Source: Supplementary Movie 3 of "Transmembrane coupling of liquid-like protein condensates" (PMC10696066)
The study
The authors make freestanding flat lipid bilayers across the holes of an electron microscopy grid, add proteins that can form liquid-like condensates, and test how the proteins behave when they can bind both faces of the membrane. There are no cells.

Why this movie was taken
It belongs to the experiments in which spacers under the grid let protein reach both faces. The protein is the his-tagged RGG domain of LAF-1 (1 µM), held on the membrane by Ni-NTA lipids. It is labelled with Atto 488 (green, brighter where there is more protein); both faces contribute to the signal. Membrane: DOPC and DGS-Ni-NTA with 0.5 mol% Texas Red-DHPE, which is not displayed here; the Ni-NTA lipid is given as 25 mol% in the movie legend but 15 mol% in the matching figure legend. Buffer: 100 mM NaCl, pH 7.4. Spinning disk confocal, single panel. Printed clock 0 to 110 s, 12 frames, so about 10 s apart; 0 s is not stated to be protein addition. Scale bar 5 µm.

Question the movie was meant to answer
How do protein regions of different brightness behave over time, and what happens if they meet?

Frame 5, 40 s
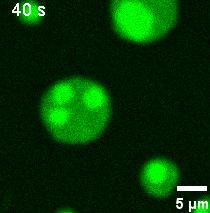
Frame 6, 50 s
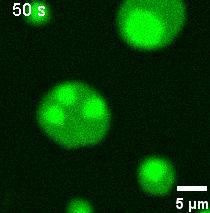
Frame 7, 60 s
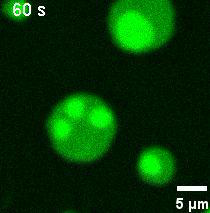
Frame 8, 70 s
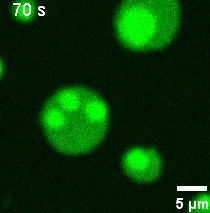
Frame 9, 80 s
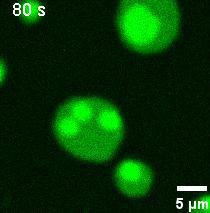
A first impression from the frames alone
The brightest regions keep a nearly fixed triangle, moving far less relative to each other than free patches do. By my rough reading (about ±0.2 µm), the widest pair stays near 7 µm apart from 40 to 90 s. The closest pair stays near 3.9 µm until 70 s and then steps to about 3.4-3.5 µm. The third spacing changes by only about 0.7 µm. Over the same time whole patches step 1-3 µm per 10 s. A free domain of the bright regions' size (radius about 1.7 µm), slowed only by water, should wander about 2-2.5 µm in 10 s, so relative motion should be larger still. Bright regions therefore seem strongly slowed inside the condensed layer. They still fuse and round, so the layer is not solid. Inference: if they are overlaps, a rich layer on one face drags against the rich layer on the other, or the condensed protein layer has a much higher two-dimensional viscosity than the lipid. The notes treat these regions as freely mobile passengers. This slowing could control how long bright regions wait before they meet.

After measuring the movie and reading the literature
Bright spots barely move inside protein patches
In the few protein patches that could be followed, bright spots inside a patch were carried and turned with it but moved relative to each other far less than free patches of the same size do; why they are held back is not tested.

When protein condenses on both faces of a freestanding membrane, medium-bright patches contain brighter spots, which the paper reads as condensed protein on both faces. The first reader saw three such spots keep nearly the same triangle while the patch wandered. This is confirmed for that one triangle: spacings of 6.5-6.9, 4.4-5.2 and 3.3-4.0 µm from 40 to 90 s, with an rms change of 0.28 µm per 10 s. It is not rigid. It changed more at 20-40 s, after two patches fused, and its closest pair merged by 100 s.

The free comparison can be measured. Movie 2 domains of this size diffuse at 0.13-0.15 µm²/s, close to the limit set by water, at lags of 1 to 15 s. The spots behave nominally as D of 0.002-0.004. All 150 simulated runs of free discs in the patch had a contact within 50 s, but D = 0.01 also covers the data, so free motion is excluded while the factor is uncertain.

The second fully visible patch in Movie 3 agrees: its spot is steadier than simulated free discs. In Movie 4, at 2 s, 13 of 15 spot pairs hold within 0.21 µm rms over 10 s while the patch moves; two do not, and one of these shortens by about 0.5 µm beside an incoming domain. In Movie 5 the pattern turns with the patch in 17 of 18 steps, a weaker test without spot tracking.

The cause is not tested. A layer of condensed protein with very high surface viscosity is my leading reading, at about even odds; the paper's lipid FRAP slows only two-fold, so lipid alone seems too fluid. Trapping is a serious rival: the triangle's spread levels off after 20 s, the lower-right spot's apparent diffusion falls with lag, and small Movie 4 spots are stiller than one viscosity predicts. Drag between the two faces cannot be separated by brightness. The control is one-sided and of possibly different lipid mix.

The paper reports slower rounding and slower lipids and infers reduced fluidity, and a reviewer expected different viscosities. It does not track these spots, and Fig. 3d skips 30-80 s. Domain diffusion in freestanding bilayers, including viscous surroundings, is established for lipid domains, so this is a new case of a known kind. Deciding needs fast tracking of many spots of different sizes: a viscous sheet predicts weak size dependence and continuing spread, trapping predicts a plateau.

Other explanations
1. Trapping by interaction between spots, or between spots and the patch rim, about 35%. For: levelling spread in the triangle; lower-right spot stays 0.74-1.08 µm off centre for 100 s with falling apparent D; very still small spots in Movie 4. Against: the closest pair draws together and fuses.
2. Sliding friction between the protein layers on the two faces as a separate cause, about 10%. Cannot be tested: faces are told apart only by brightness.
3. Confinement plus hydrodynamic coupling of near neighbours alone, less than 5%. Confinement was simulated; free neighbours at similar spacing change by 1.6 µm in 10 s. Coupling inside a patch was not simulated.
4. Slow sampling hiding large excursions, less than 3%. Movie 4 at 2 s shows none in 13 of 15 pairs; the a-b pair shortens steadily by about 0.5 µm beside the incoming domain.
5. Flow inflating free motion, less than 5%. Raw and locally corrected Movie 2 steps agree (0.72 and 0.74 µm) and drift is about 0.05 µm/s.
6. Tracking bias, excluded as the cause: a centroid tracker pulled the close pair together, replaced by the disc fit.
7. Different lipid mix in the control: Movie 2 is 15 mol% Ni lipid, while Movie 3 is given as 25 or 15. Unlikely to matter, since whole patches in Movie 3 also step 1.58 and 2.18 µm rms per 10 s, but no matched-size free domain exists in Movie 3.

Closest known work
PMC10696066 (source; opened): same system. Same: protein-rich regions have slower lipids (1.6 and 2.1 times by half-time) and slower fusion. Differs: no motion of bright spots inside patches.
PMC6023006 (review of membrane hydrodynamics; opened by passages): nearest known physics. Same: large domains in freestanding bilayers follow 1/radius, and it cites Cicuta et al. on domains in fluid and in ordered surroundings. Differs: lipid phases only, no peripheral condensate.
PMC10173458 (simulations, protein crowding raises membrane viscosity; search opening only): same direction, molecular scale.
PMC10257014 (asymmetric domains in hemifused vesicles; search opening only): no protein condensate.
Left as new: spots in these few patches keep a nearly fixed arrangement, with a measured contrast to free domains in the same kind of membrane. Searches in checks returned no paper that tracks such domains; the search covers titles and abstracts only.

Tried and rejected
Threshold tracking merged the close pair at 80-90 s and windowed centroids pulled it together; replaced by a disc fit. The upper-right patch of Movie 3 was dropped because the image edge cuts it in every frame; its radial rms step, 0.194 µm, lay just above the 0.1st percentile and below the 1st percentile of its free simulation but is not counted. Movie 4 spots f and g had final centroids up to 8 px from their seeds and g is near the scale bar; without them 5 of 6 small-spot pairs are within 0.18 µm rms in 10 s and 1 of 6 (a-b) is 0.36. Movie 5 was not spot-tracked: its bright regions touch. Its correlation takes the best of 120 rotations, which favours high values, and no free-disc null was made; frames 5-6 failed (0.55 at 174°). Size dependence not measured.

